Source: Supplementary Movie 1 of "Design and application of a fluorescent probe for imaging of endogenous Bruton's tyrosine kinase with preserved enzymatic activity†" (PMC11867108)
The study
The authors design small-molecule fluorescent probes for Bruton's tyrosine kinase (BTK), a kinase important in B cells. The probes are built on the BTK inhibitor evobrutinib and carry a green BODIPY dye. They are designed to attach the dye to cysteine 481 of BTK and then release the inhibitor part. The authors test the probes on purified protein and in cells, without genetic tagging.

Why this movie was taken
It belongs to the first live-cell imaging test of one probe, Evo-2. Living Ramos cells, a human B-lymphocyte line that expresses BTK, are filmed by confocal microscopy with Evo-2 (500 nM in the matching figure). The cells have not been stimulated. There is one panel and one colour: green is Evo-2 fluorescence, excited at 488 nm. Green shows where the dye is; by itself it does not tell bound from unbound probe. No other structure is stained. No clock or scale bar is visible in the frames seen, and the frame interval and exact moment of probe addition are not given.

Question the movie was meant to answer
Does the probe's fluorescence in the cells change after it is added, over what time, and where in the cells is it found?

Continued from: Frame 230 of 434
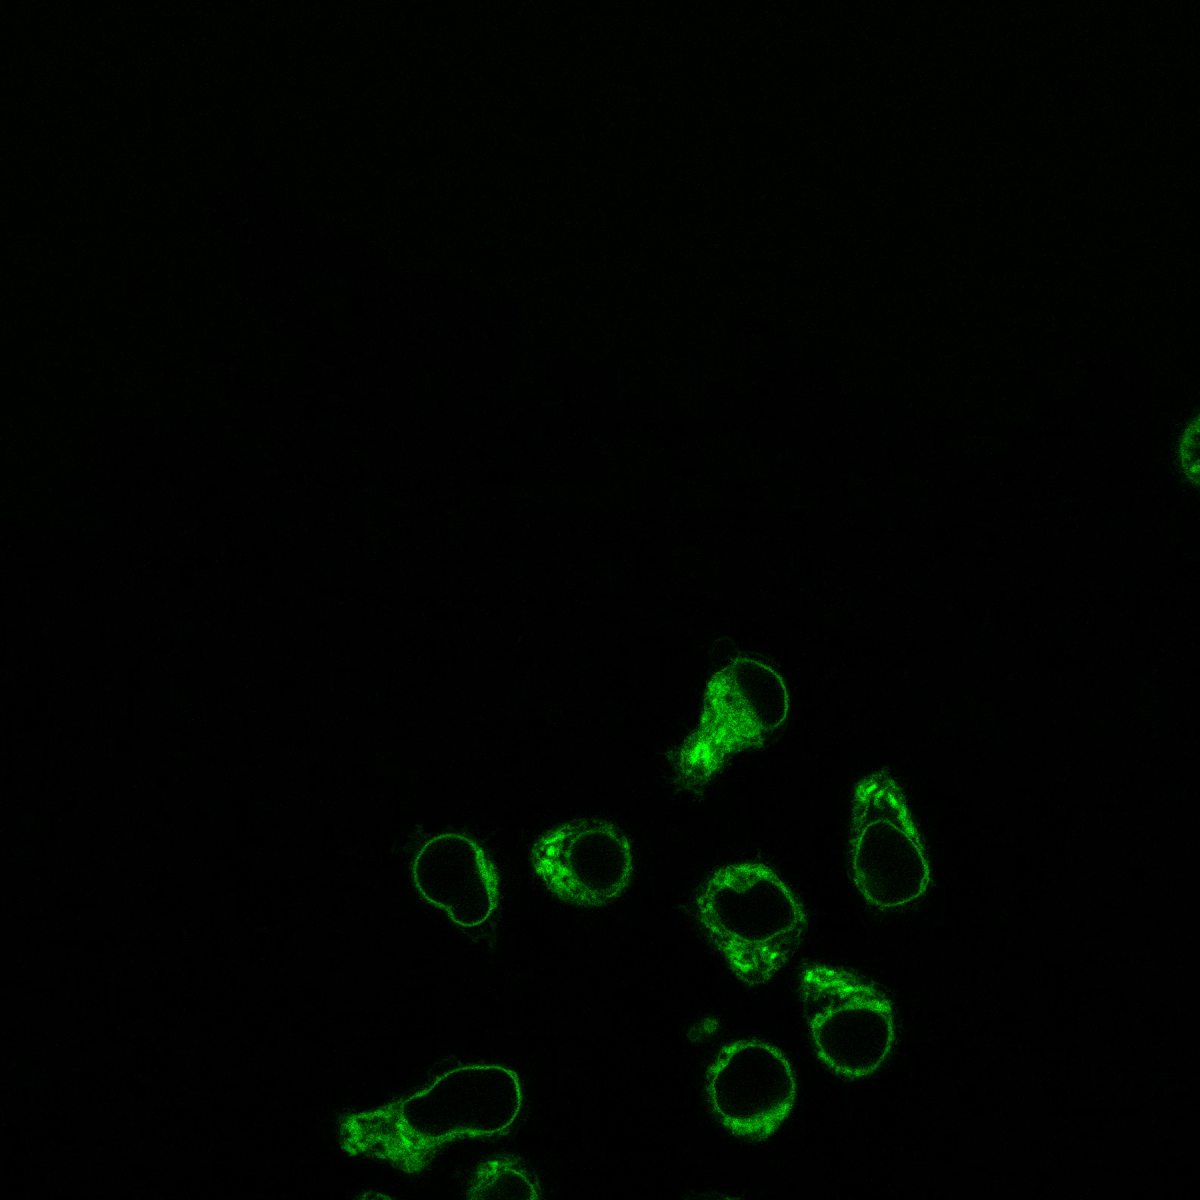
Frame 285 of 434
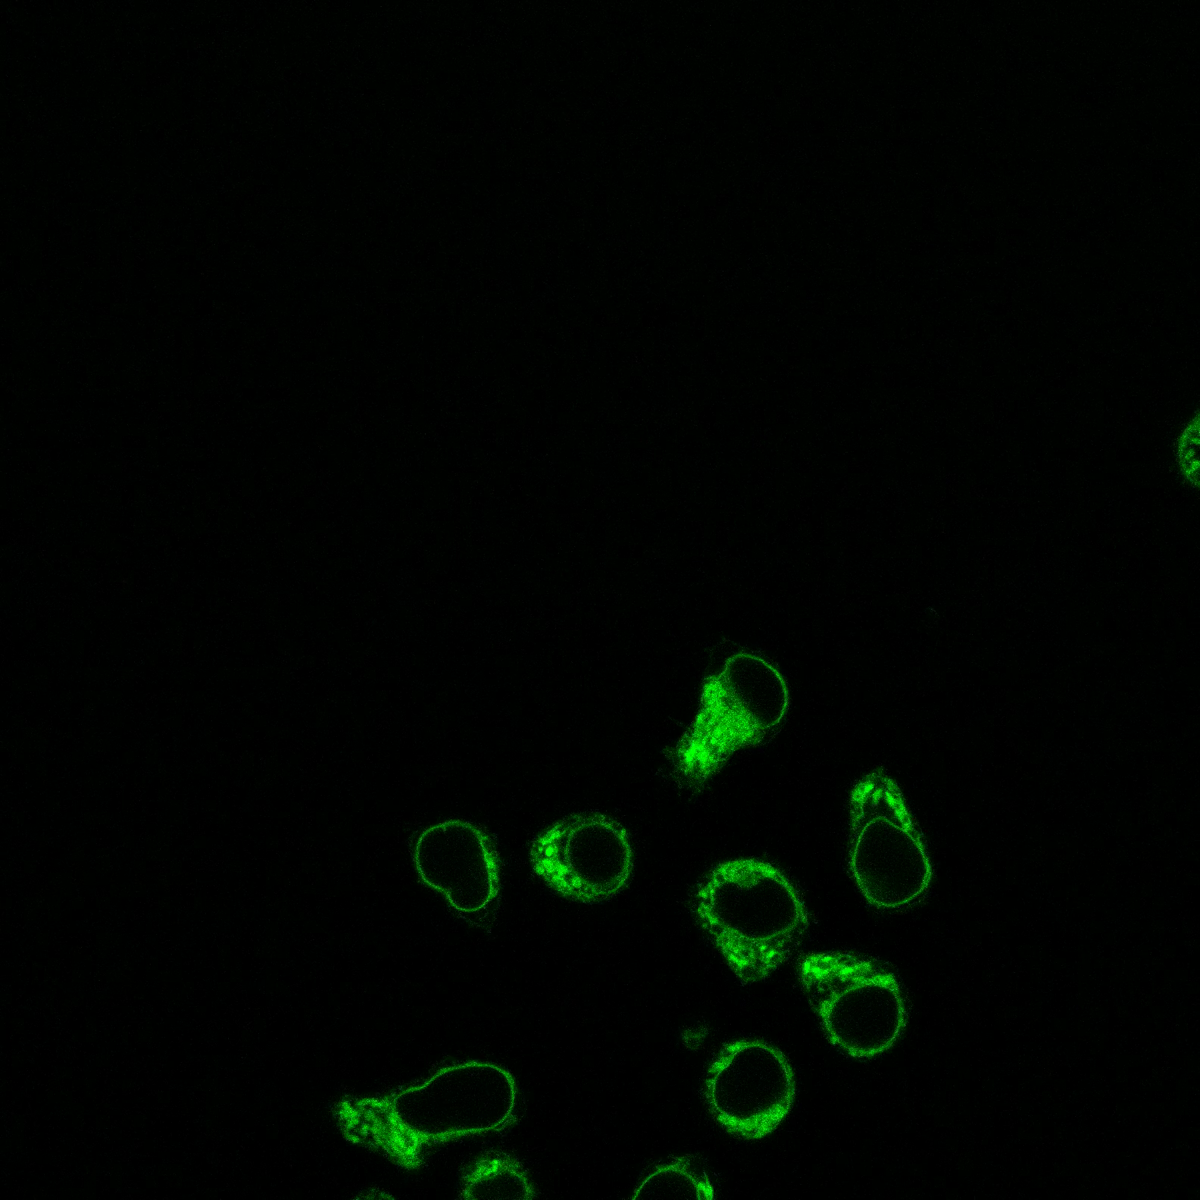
The Ramos cells still gain Evo-2 dye, by about a sixth over this interval, more slowly than before. The labelled organelles keep their kind and place: the round cell's bright bodies and the tapered cell's rods were there earlier and persist, and the elongated cell's ruffled end still shows a mesh of bright knots and dark gaps. They stand out mainly because they carry more dye, with no general coarsening. Such lasting structures are hard to explain by cytosolic BTK alone; mitochondria, Golgi, lysosomes or ER could each contribute, and no marker separates them. There is no clear sign here of mitochondria fragmenting under light or dye stress.

Nuclei stay dark and surface signal faint, with no sign of the BTK recruitment expected on stimulation. In the advancing cell, the nucleus moves farther than the organelle-filled front, so the cell compacts. The indented nucleus of another cell keeps its notch at about the same depth, and a further cell enters at the field's edge, so motility continues.

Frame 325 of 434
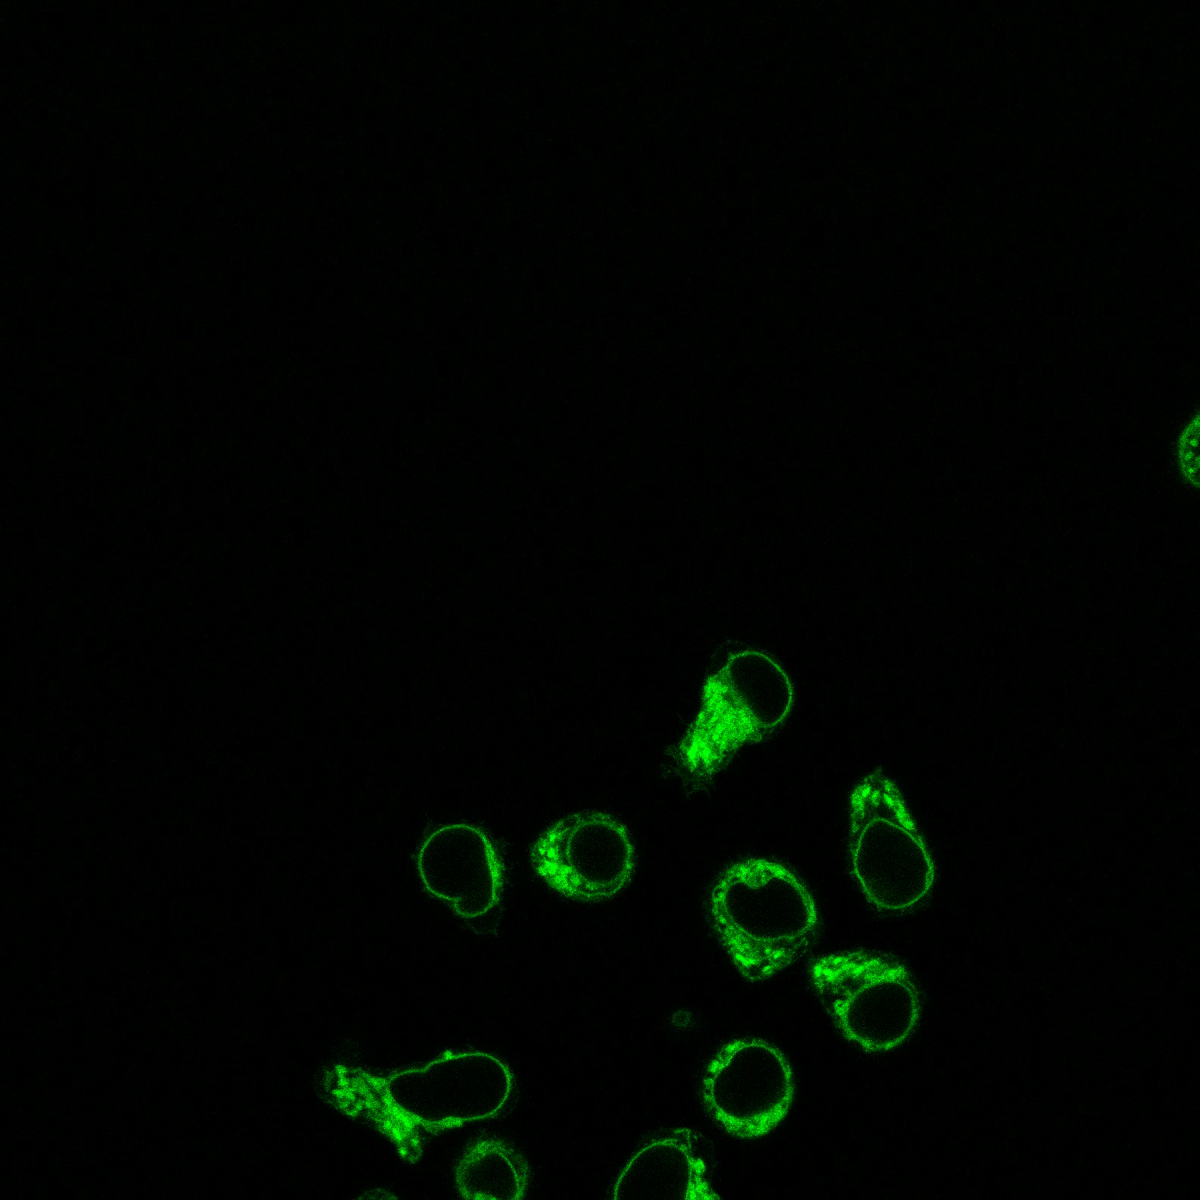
The Ramos cells now gain Evo-2 dye only slowly, by about a tenth over this interval, so uptake and retention may be approaching balance with loss or bleaching. The distribution has settled: nuclei stay dark, the nuclear rim is sharp, and the round cell keeps its bright bodies. These are therefore lasting organelles rather than a brief focus effect, though their identity remains open.

The cells keep reshaping. The elongated cell pushes its organelle-filled end outward and splits it into two clumpy lobes, while its nuclear outline buckles, and a very faint, organelle-free dome begins to show beside that end. The indented nucleus of another cell gradually folds into a distinct lobe, and the large central cell's nucleus is also notched. Cytoskeletal forces probably deform these nuclei, or crowded organelles press on them. Two neighbouring cells drift the same way. In one, the nucleus leads and the organelle-rich end trails, as a uropod would, so cell polarity differs or switches. Continued movement argues against acute toxicity.

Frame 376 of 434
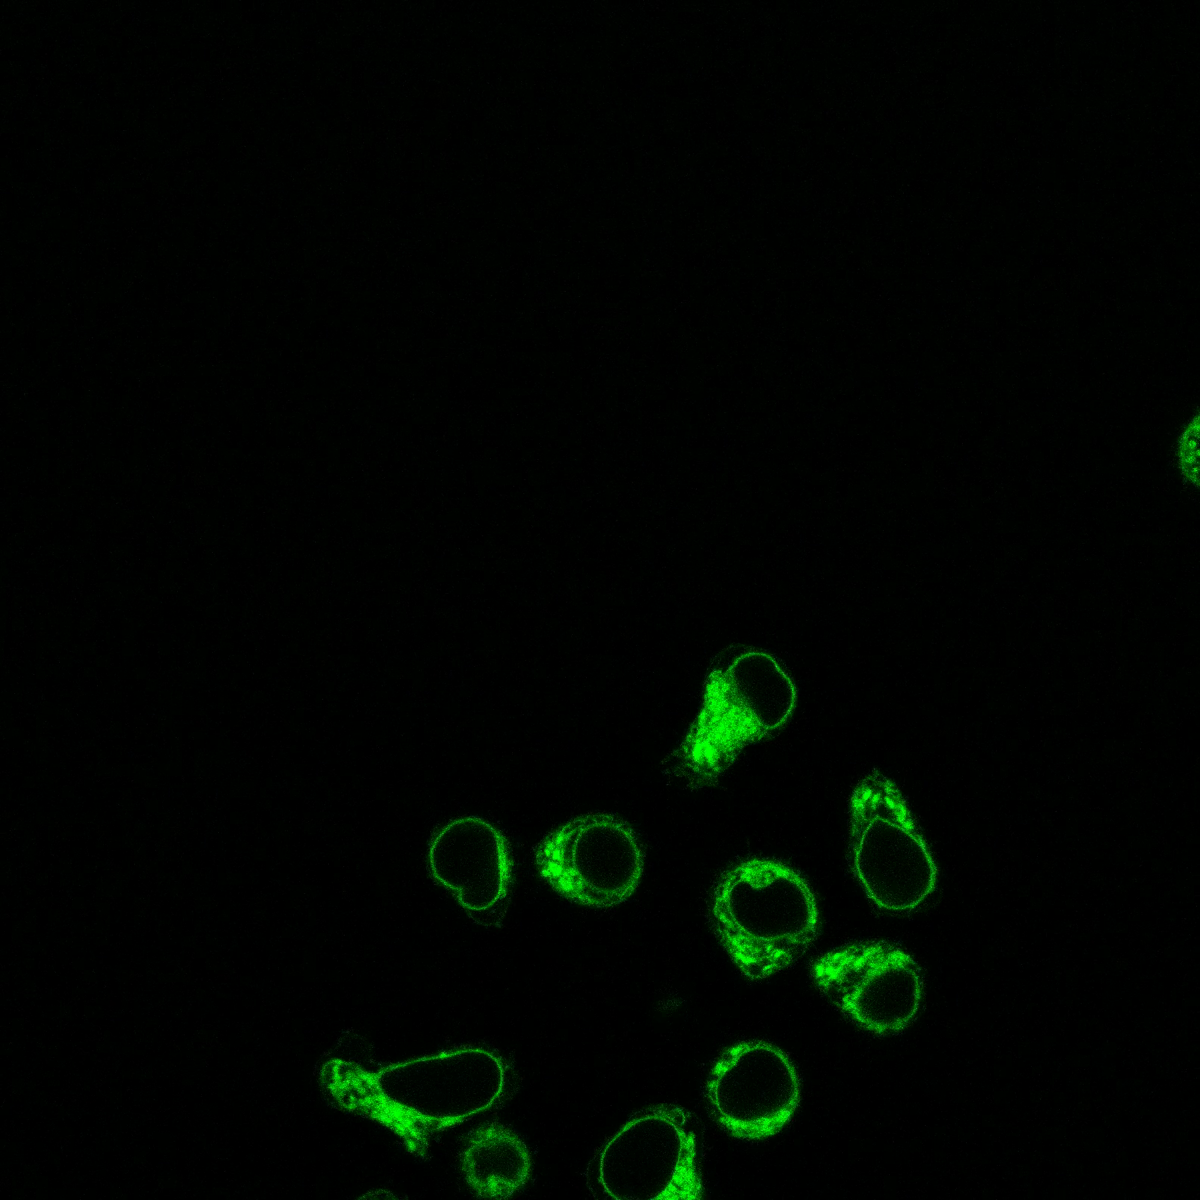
The Ramos cells are close to steady Evo-2 loading. Typical signal gains only about six per cent, the round cell none, and some others a little more, so entry and retention now nearly match loss or bleaching. A plateau could mean that reactive BTK is used up, but membrane partitioning reaching equilibrium would look the same. The round cell's bright bodies and the tapered cell's rods persist, so dye stays in organelles, while nuclei remain dark. One small cell's dark nucleus briefly gives way to mesh-like signal and then partly returns, probably because the optical section grazed the cytoplasm above or below it, not because dye entered the nucleus.

The elongated cell's buckled nucleus smooths and tapers toward its organelle-filled end, whose upper lobe compacts, and the dim dome beside that end gains a rounded, faint outline. Buckling that reverses suggests changing cytoskeletal load on a pliable nucleus rather than lasting damage. The formerly advancing cell still shifts, but about a third as far per image as when it advanced fastest; its nucleus gains a notch and shows a smaller profile, so it is also turning or leaving the section. Motility persists.

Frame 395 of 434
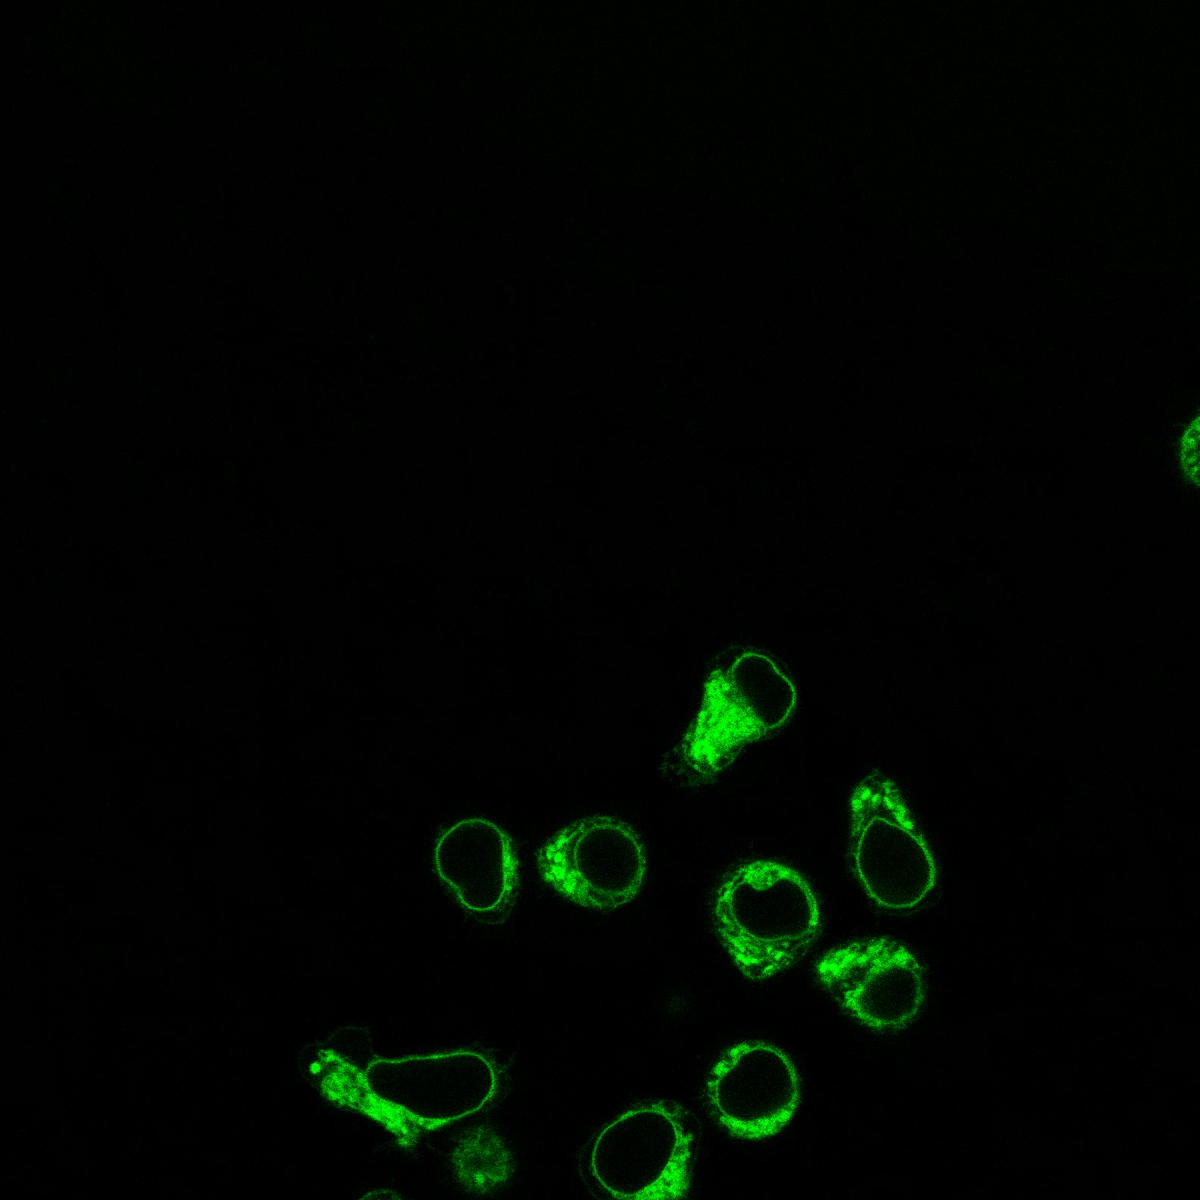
The Ramos cells remain near steady Evo-2 loading, with very little overall gain and dark nuclei, but the elongated cell shows more about where the dye sits. Its organelle-filled end pushes farther outward and the nucleus shifts the same way. A small ring appears near its tip and then becomes a compact bright spot, probably a vesicle, lysosome or lipid droplet passing through the focal plane or filling with dye.

Beside that end, the rounded, organelle-free dome grows into a clear bulge with a faint outer membrane. It resembles a bleb, where pressure pushes membrane outward, though a thin protrusion is possible. Its interior is about as dim as the nuclear interior, above the medium but only about one twenty-fifth of the organelle-filled cytoplasm. Soluble labelled BTK should enter such cytosol, so most visible dye is probably held on organelles, with any soluble pool much weaker; out-of-focus light may supply part of the dim interior.

The neighbouring indented nucleus opens its notch, again showing reversible deformation. The small cell's nuclear void gives way to dim mesh, consistent with a section grazing its cytoplasm.

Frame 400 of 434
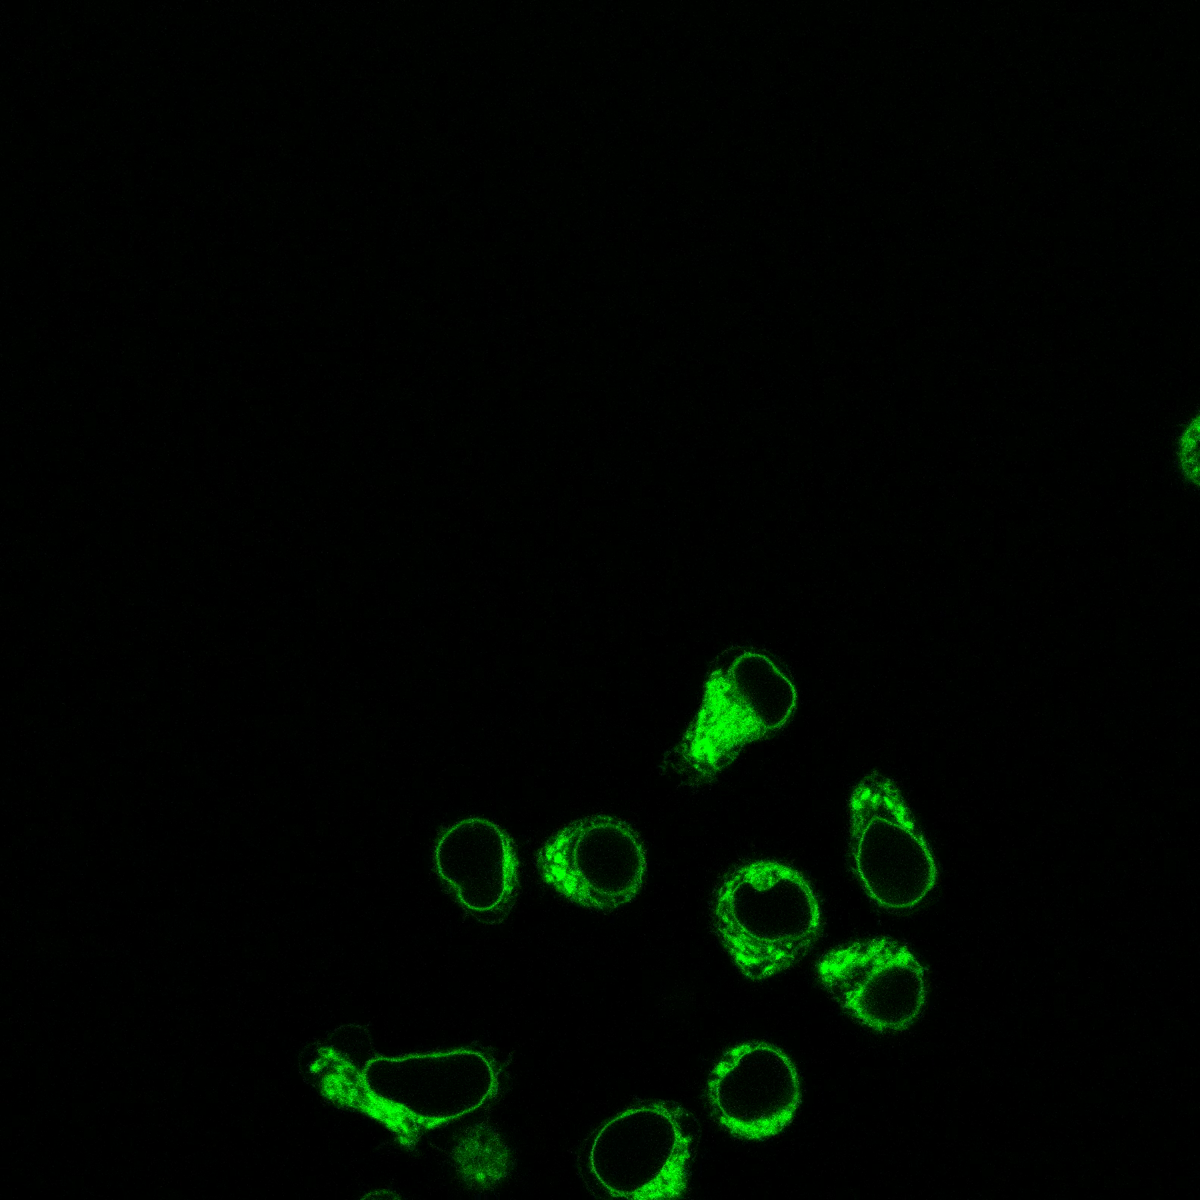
The Ramos cells remain near steady Evo-2 loading over this short interval. Cytoplasmic signal and its organelle pattern hold in every cell, and the nuclei stay dark with sharp rims, so any remaining uptake is roughly matched by loss or bleaching.

The clearest change is at the tip of the elongated cell's organelle-filled end, where the compact bright spot gives way to short, elongated bodies. The spot probably moved out of the optical section or merged with neighbouring organelles. Such rapid turnover favours a mobile vesicle or droplet over one steadily filling with dye, and shows that organelle movement continues.

The bulge beside that end keeps its faint membrane and nearly dark interior. Neither organelles nor visible dye have filled it, which again suggests that soluble labelled protein contributes little to the signal, although a thin bulge would also look dim. Without a known frame interval, its persistence cannot separate a bleb from a slower protrusion.

